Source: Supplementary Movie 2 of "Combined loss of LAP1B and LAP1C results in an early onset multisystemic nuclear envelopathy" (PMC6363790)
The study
The authors examine patients homozygous for a nonsense mutation (c.961C>T, p.Arg321*) in TOR1AIP1, the gene encoding LAP1, a protein of the inner nuclear membrane. They grow primary skin fibroblasts from patients and unaffected controls and compare their nuclei and their movement.

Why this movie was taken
It is one of three matching films of a scratch wound assay, one of control cells and one for each of two patients. This one shows fibroblasts from Patient 1 (III-3), well C4. Cells were seeded at 20,000 per well in a 96-well plate, grown overnight to a monolayer and scratched with a WoundMaker tool, then imaged in an IncuCyte ZOOM. Single panel, phase contrast, no fluorescent marker; the wound runs horizontally across the field. Images were recorded every 2 h for 126 h in all; the printed clock (day, h:min) goes from day 0, 0:00 to day 2, 4:00 in the usable frames. Scale bar 300 µm; field 1.43 x 1.97 mm.

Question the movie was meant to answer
How do fibroblasts carrying this mutation behave at a scratch wound over time, and how does this compare with control cells?

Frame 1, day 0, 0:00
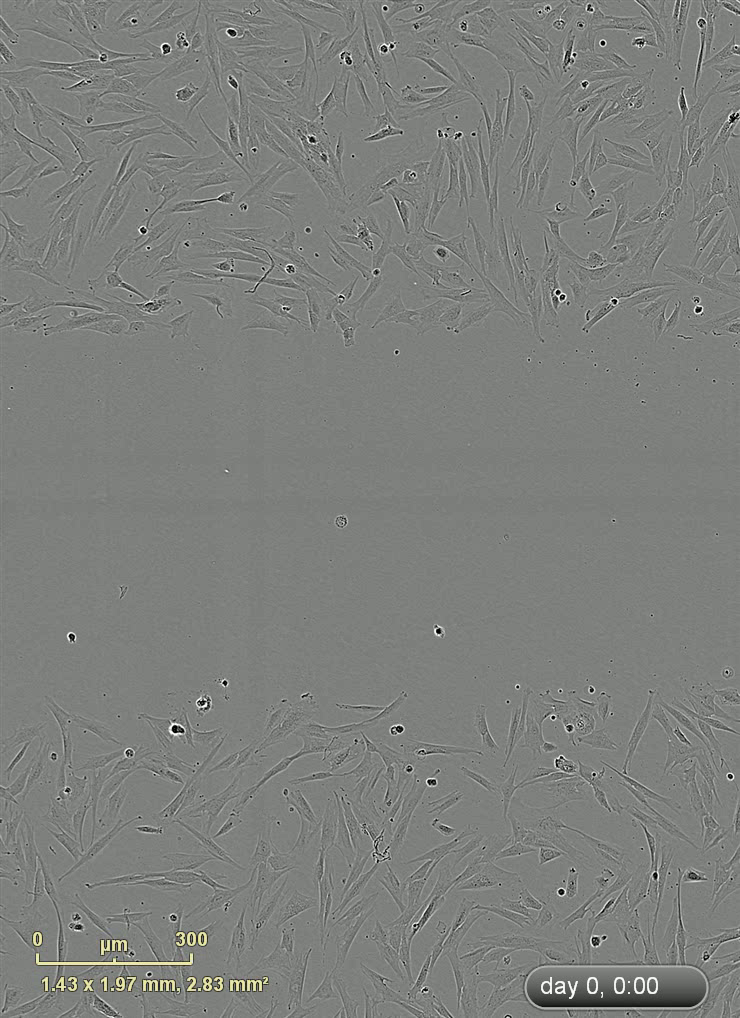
These dermal fibroblasts have just lost their neighbours along a strip about 700 µm wide, and the margins show almost no response yet. Fibroblasts normally answer such free space by extending actin-driven lamellipodia, gripping the matrix through integrin adhesions, pulling the body forward with actomyosin and turning the nucleus and centrosome onto the migration axis. Because they adhere only loosely to one another, they tend to enter a wound as individuals or streams rather than as a sheet. The nucleus takes part: LINC complexes couple it to the cytoskeleton, and in other fibroblast work LAP1, which binds lamins and activates torsinA, is needed to position it before migration. The homozygous nonsense mutation probably removes functional LAP1, so the experiment asks whether these cells can still polarise, move and fill the gap; slower division or poor survival could also delay closure.

At this moment the cells are attached and spindle-shaped, with gaps between them, so the layer is not tightly packed. Some edge cells lie along the margin and others point into the wound, an orientation probably inherited from the layer. The wound is nearly empty, with a few rounded cells or remnants, likely scratch damage. Phase contrast cannot show LAP1, and any defect must be judged against the control film.

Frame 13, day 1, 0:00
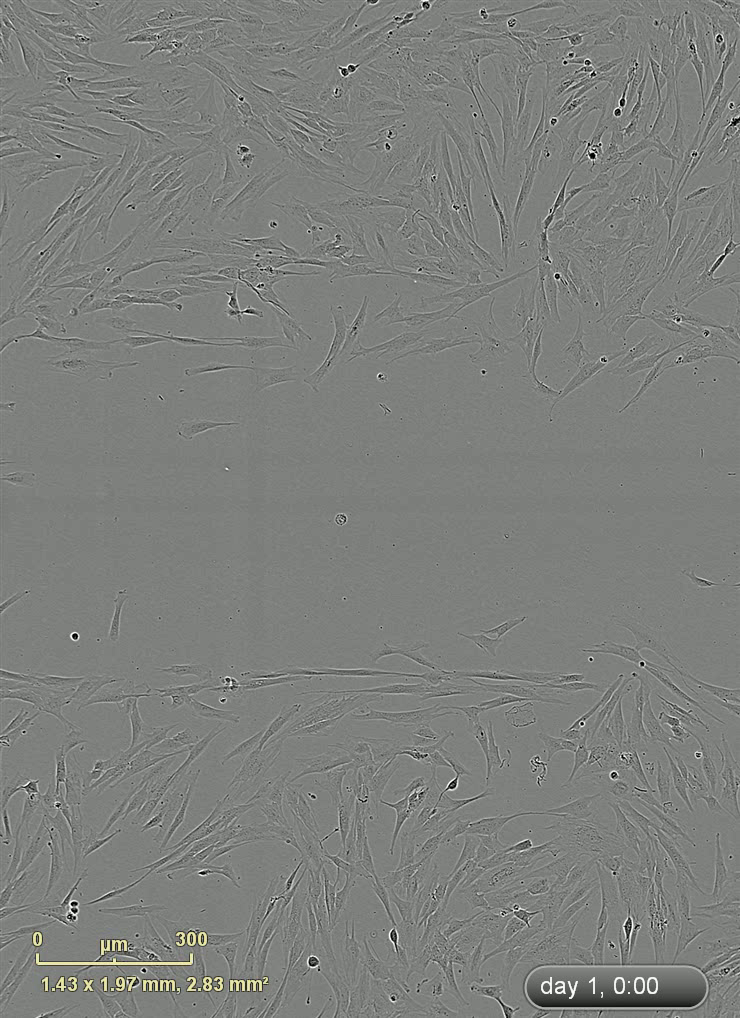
After 24 h the patient fibroblasts are alive, spread and motile, yet they have hardly closed the wound. The margins have advanced unevenly, by roughly 50–100 µm, leaving a gap of some 550–600 µm. A few spindle-shaped cells have gone ahead singly or in pairs, so at least some can leave the layer and enter free space.

Most striking, many edge cells now lie parallel to the wound, nearly end to end along the lower margin. This is more than at the start, so their orientation is not simply inherited from the layer. Elongated fibroblasts align with neighbours and boundaries, and scratch marks in the matrix could guide them too; cells lying this way would probably travel along the edge rather than across it. Poor nuclear and centrosome orientation without LAP1 might contribute, but neither is resolved here.

Behind the margins the layer looks fuller, through spreading, division or both, arguing against wholesale cell loss. Whether this advance is abnormally slow needs the control film.

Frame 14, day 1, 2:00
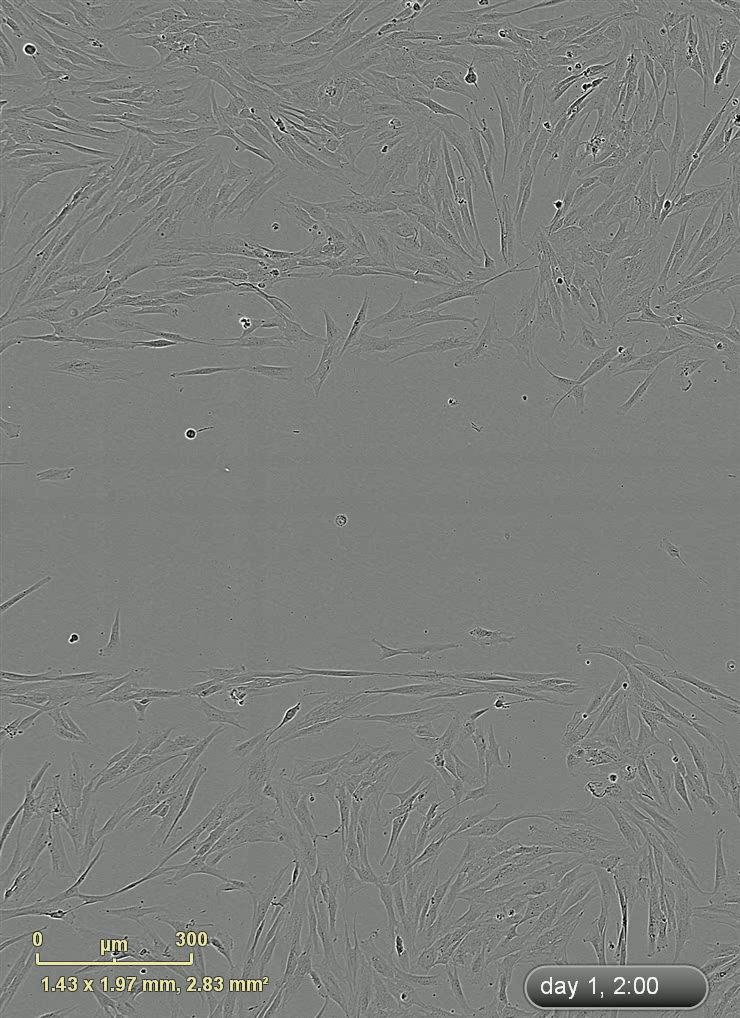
The patient fibroblasts keep moving and reshaping, but little of this movement carries the margins into the wound, and in these 2 h the gap stays about the same width. At the upper margin, foremost cells shift their bodies and change contacts while their leading tips gain almost no ground. The chain of cells along the lower margin remains aligned with the wound, so this arrangement is lasting.

The isolated cells show that locomotion itself is possible: one near the side of the gap seems to have travelled about 80 µm, if it is the same cell, while others barely moved. That fits a problem of direction or persistence better than general paralysis, though a role for lost LAP1 is a guess.

One spindle-shaped pioneer has apparently rounded up, leaving a thin process, probably a retraction fibre. It may be entering mitosis or losing adhesion and dying; daughter cells or respreading would separate these.

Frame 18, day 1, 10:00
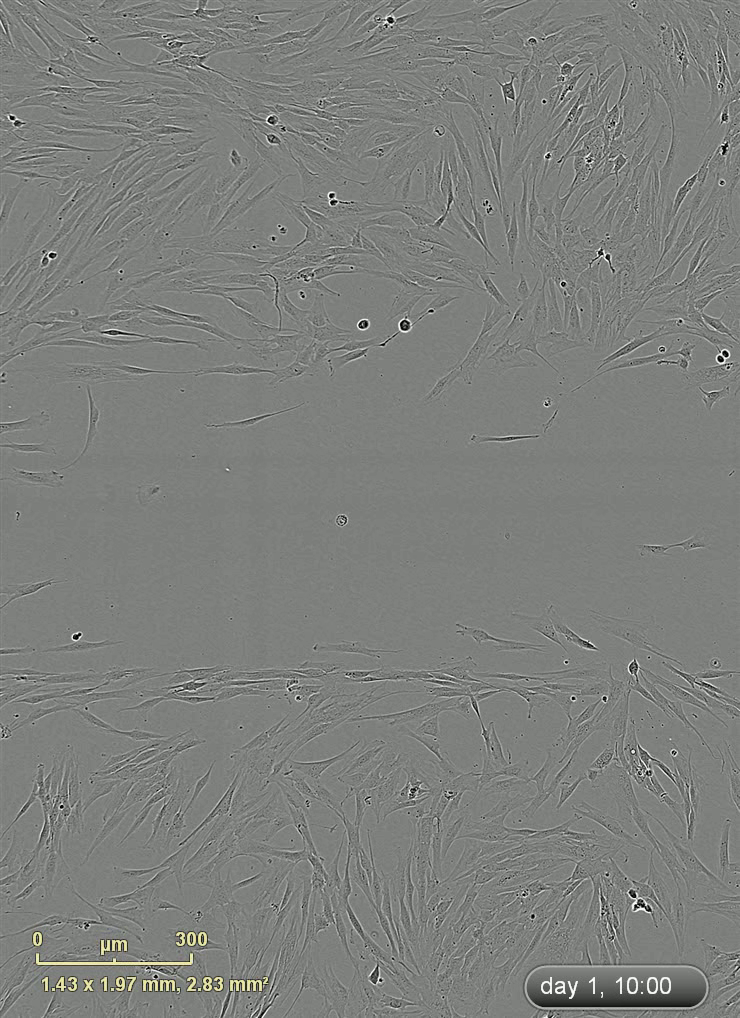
The patient fibroblasts keep sending individuals into the wound, but over these 8 h the layer behind them does not follow, so the gap stays about 550 µm wide. More spindle cells now lie ahead of the upper margin, and several, including one that left the margin during this interval and is now roughly 100 µm out, lie nearly parallel to the wound. The lower chain persists, with scattered cells just beyond it. Leaving the layer therefore seems easier for these cells than holding a course across the gap; poor polarity without LAP1 is one possible cause, unproven here.

The upper margin is rearranging rather than frozen: cells that filled one stretch have shifted or retracted, opening a bay. Two rounded cells sit there, one astride a thin taut process that resembles retraction fibres. They are probably entering mitosis, though detachment or death is possible.

The earlier rounded pioneer probably divided. Two hours after it rounded, its place was held by a small, thinly spread cell, with a slender spindle cell lying in line with the old process and pointing the other way, as re-adhering daughters would. The small cell then crawled about 150 µm, some 100 µm of it deeper into the wound, while the spindle barely moved. The separation itself fell between images, so a neighbour arriving remains possible.

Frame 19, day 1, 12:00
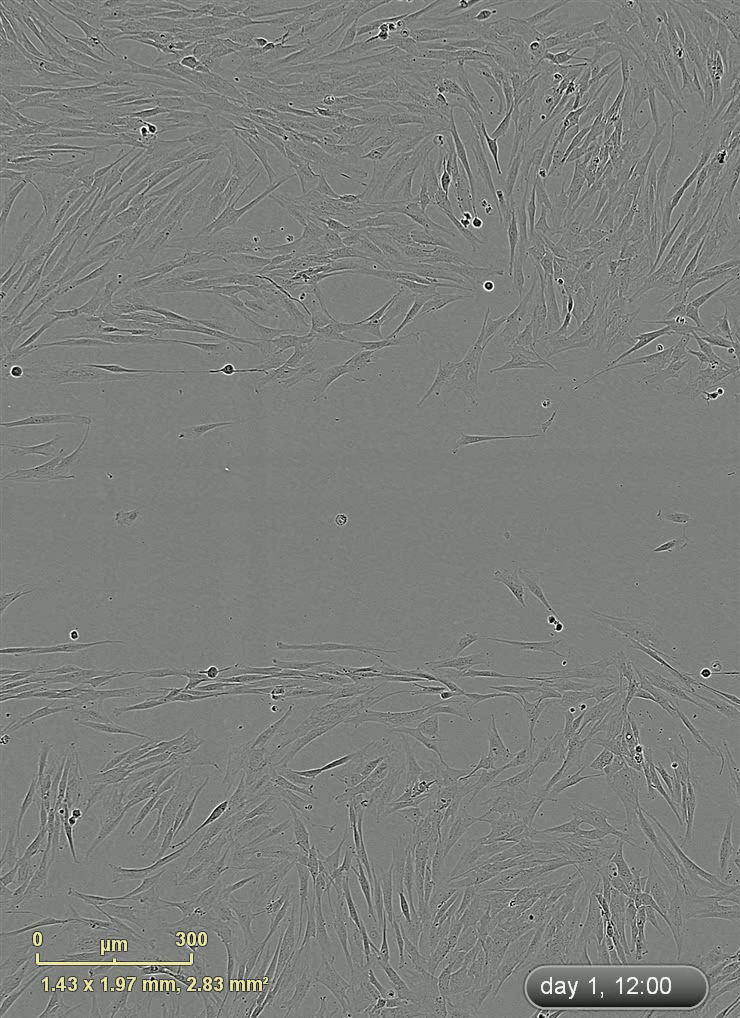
Division is probably adding cells at the patient margin, but the extra cells are not yet closing the gap, which stays about 550 µm wide. The two rounded cells in the upper bay are gone, and spread, spindle-shaped cells now occupy their places. This strengthens the mitosis reading, since dermal fibroblasts can divide and re-adhere within such an interval, although detachment and arrival of neighbours remain possible. New rounded cells sit along both margins and in the layer. Just ahead of the lower margin two small rounded cells touch, near where a dark, contracting spindle lay 2 h ago; this pair looks like the end of a division.

The isolated pioneer ahead of the upper margin shows that a patient cell can establish a front and rear. Its front has widened and advanced about 40 µm while its tail stays anchored, as expected when protrusion outpaces rear release. It travels mostly along the wound, and the lower chain keeps the same alignment. Beside the rounded pair, however, two spread cells have pushed their fronts about 75 µm across the gap in these 2 h, so some patient cells can steer outward and move quickly. Poor persistence remains plausible, with LAP1's contribution unproven.

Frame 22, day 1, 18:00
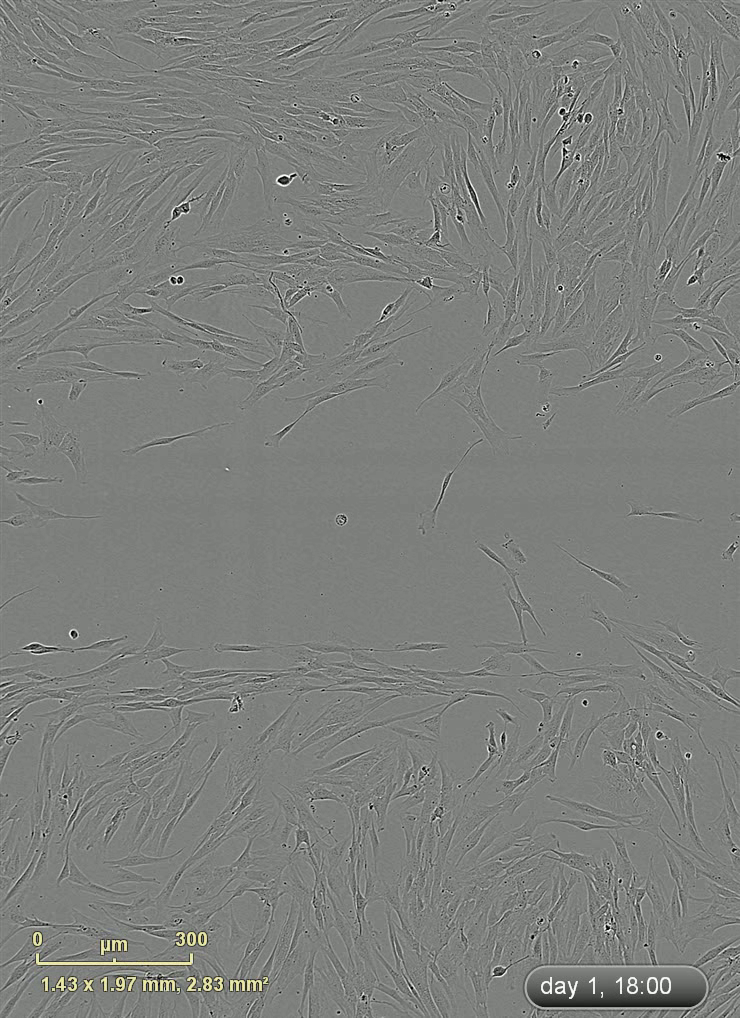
The patient fibroblasts are now pushing further into the wound from both sides, as loose streams, and over these 6 h the share of the original gap covered by cells rises from about 25% to 31%. On the upper side a spread, branched cell and its neighbours extend about 80–100 µm beyond the layer, still touching cells behind them, and a second stream leads further along. The bay that had opened there has been refilled by spindle cells. On the lower side a few cells joined end to end reach nearly 200 µm ahead of the chain. A rounded pair appeared within this group at day 1, 16:00 and has since given way to spread cells, so division probably feeds this stream.

The isolated pioneer, which can be followed through every 2 h image, has turned from lying along the wound to pointing across it. Its body has moved about 130 µm and its thin tail trails behind, so front protrusion and rear release are both working. This weakens my earlier suggestion of a fixed steering defect; slow or variable orientation fits better.

Most of the lower chain remains aligned with the wound. Most of the rounded cells at both margins are gone, again consistent with division and respreading, but one in the mid-wound has not moved or changed since the scratch and is probably dead.

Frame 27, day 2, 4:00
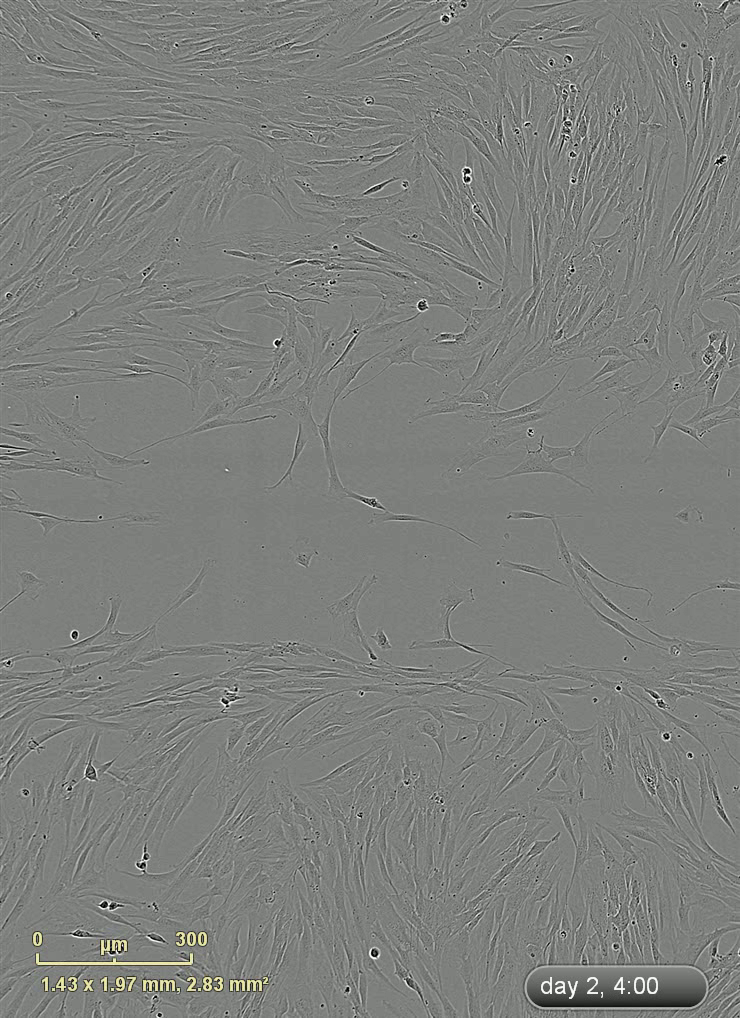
The patient fibroblasts are now bridging the wound in thin, end-to-end chains, but 52 h after scratching the layers themselves remain roughly 450-500 µm apart. The longest chain was assembled by encounter rather than drawn out behind one leader: spindle cells reaching down from the upper side have met the isolated pioneer, and a cell that came from the lower stream lies tip to tip beyond it, ending about 50 µm from the next lower-side cell. Contact between tips may then hold such chains together.

The pioneer did not keep its course. By day 1, 20:00 it had turned back along the wound, and it later partly reversed. At 22:00 it ran into the motionless rounded body in mid-wound, and granular material has moved with the cell since. The body was therefore probably dead or debris, now stuck to the fibroblast or being engulfed by it.

The front is unstable: the branched cell that led the upper stream joined a cell arriving beside it, and the group has rearranged into arcs around an open bay. Along the lower margin the aligned chain persists, yet several branched cells now extend from it across the gap, further weakening a fixed steering defect. Low persistence fits better, with LAP1's role unproven.

Behind the margins the cells look denser and more aligned, and a rounded pair may be finishing division, so wholesale cell loss is unlikely to be what limits closure.

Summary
Dermal fibroblasts normally fill free space by protruding lamellipodia, gripping matrix, contracting and releasing the rear, while LINC complexes couple the nucleus to the cytoskeleton. In other fibroblast work LAP1 and torsinA are needed for the nuclear movement that orients the centrosome (PMC10138496), and this mutation removes both LAP1 isoforms (PMC7078146). Here the patient cells began as a loose layer around a nearly empty gap of about 700 µm (day 0, 0:00). By day 1, 2:00 the gap was about 570 µm, with many lower-edge cells lying along it. At day 1, 10:00 individuals lay ahead while the margins barely followed; rounded cells, some in touching pairs, then gave way to spread ones, probably through division. By day 1, 18:00 loose streams entered from both sides and a pioneer pointed across the wound, but it soon turned back along it. At day 2, 4:00 chains from both sides met in mid-wound, yet the layers remained 450–500 µm apart. The cells therefore move and probably divide, but advance with little collective persistence.

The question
Patient 1 fibroblasts attach, spread, protrude, move and reorient, but recover only about a third of the gap width in 52 h (compare day 0, 0:00 with day 2, 4:00). In the matching control film a similar gap narrows to about 340 µm by day 1, 0:00, when this one is still about 575 µm, and its fronts meet along most of the field by about day 1, 18:00. At day 2, 4:00 cells cover about 90% of the control wound and 43% of this one. So Patient 1 is clearly slower. The cause is less clear, because its layer starts sparser, about 75% covered against 99% in the control. Patient 2, with the same mutation but a dense layer (about 98% covered), narrows nearly as fast as the control for the first day, then lags, with about 69% of the wound covered at day 2, 4:00. Low density may therefore explain part of Patient 1's delay. One field per film, with centrosomes and LAP1 unresolved, cannot separate density, division and migration; later closure lies outside these notes.

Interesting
First, the lower edge forms a lasting cable of cells parallel to the wound from day 1 to day 2, while the upper edge is looser. Straight strands along the wound also form in the Patient 2 film, but control edge cells mostly point into the gap. Scratch marks, boundary alignment or poor polarity could cause this. I am confident of the pattern, not its cause; stained matrix and a removable-barrier wound, with control cells, would test it.

Second, advance comes in phases. The gap loses about 75 µm in the first 12 h, slows almost to a halt from day 1, 2:00 to 10:00, and is entered faster later, while the layers fill from about 82% to 91%. Crowding behind the edge, perhaps from division, may help drive cells outward. I am moderately sure of the timing, not the link; nuclear tracking at matched densities, with division blocked, would test it.

Third, the chain across mid-wound arises by encounter: upper-side cells, an isolated pioneer and a lower-side cell meet tip to tip. The pioneer travelled at roughly 28 µm/h over 24 h, mostly along the wound, so persistence across the gap rather than speed seems to limit it. That is one cell; frequent imaging of many, with N-cadherin disruption and LAP1 re-expression, could test whether contact and persistence explain the delay.

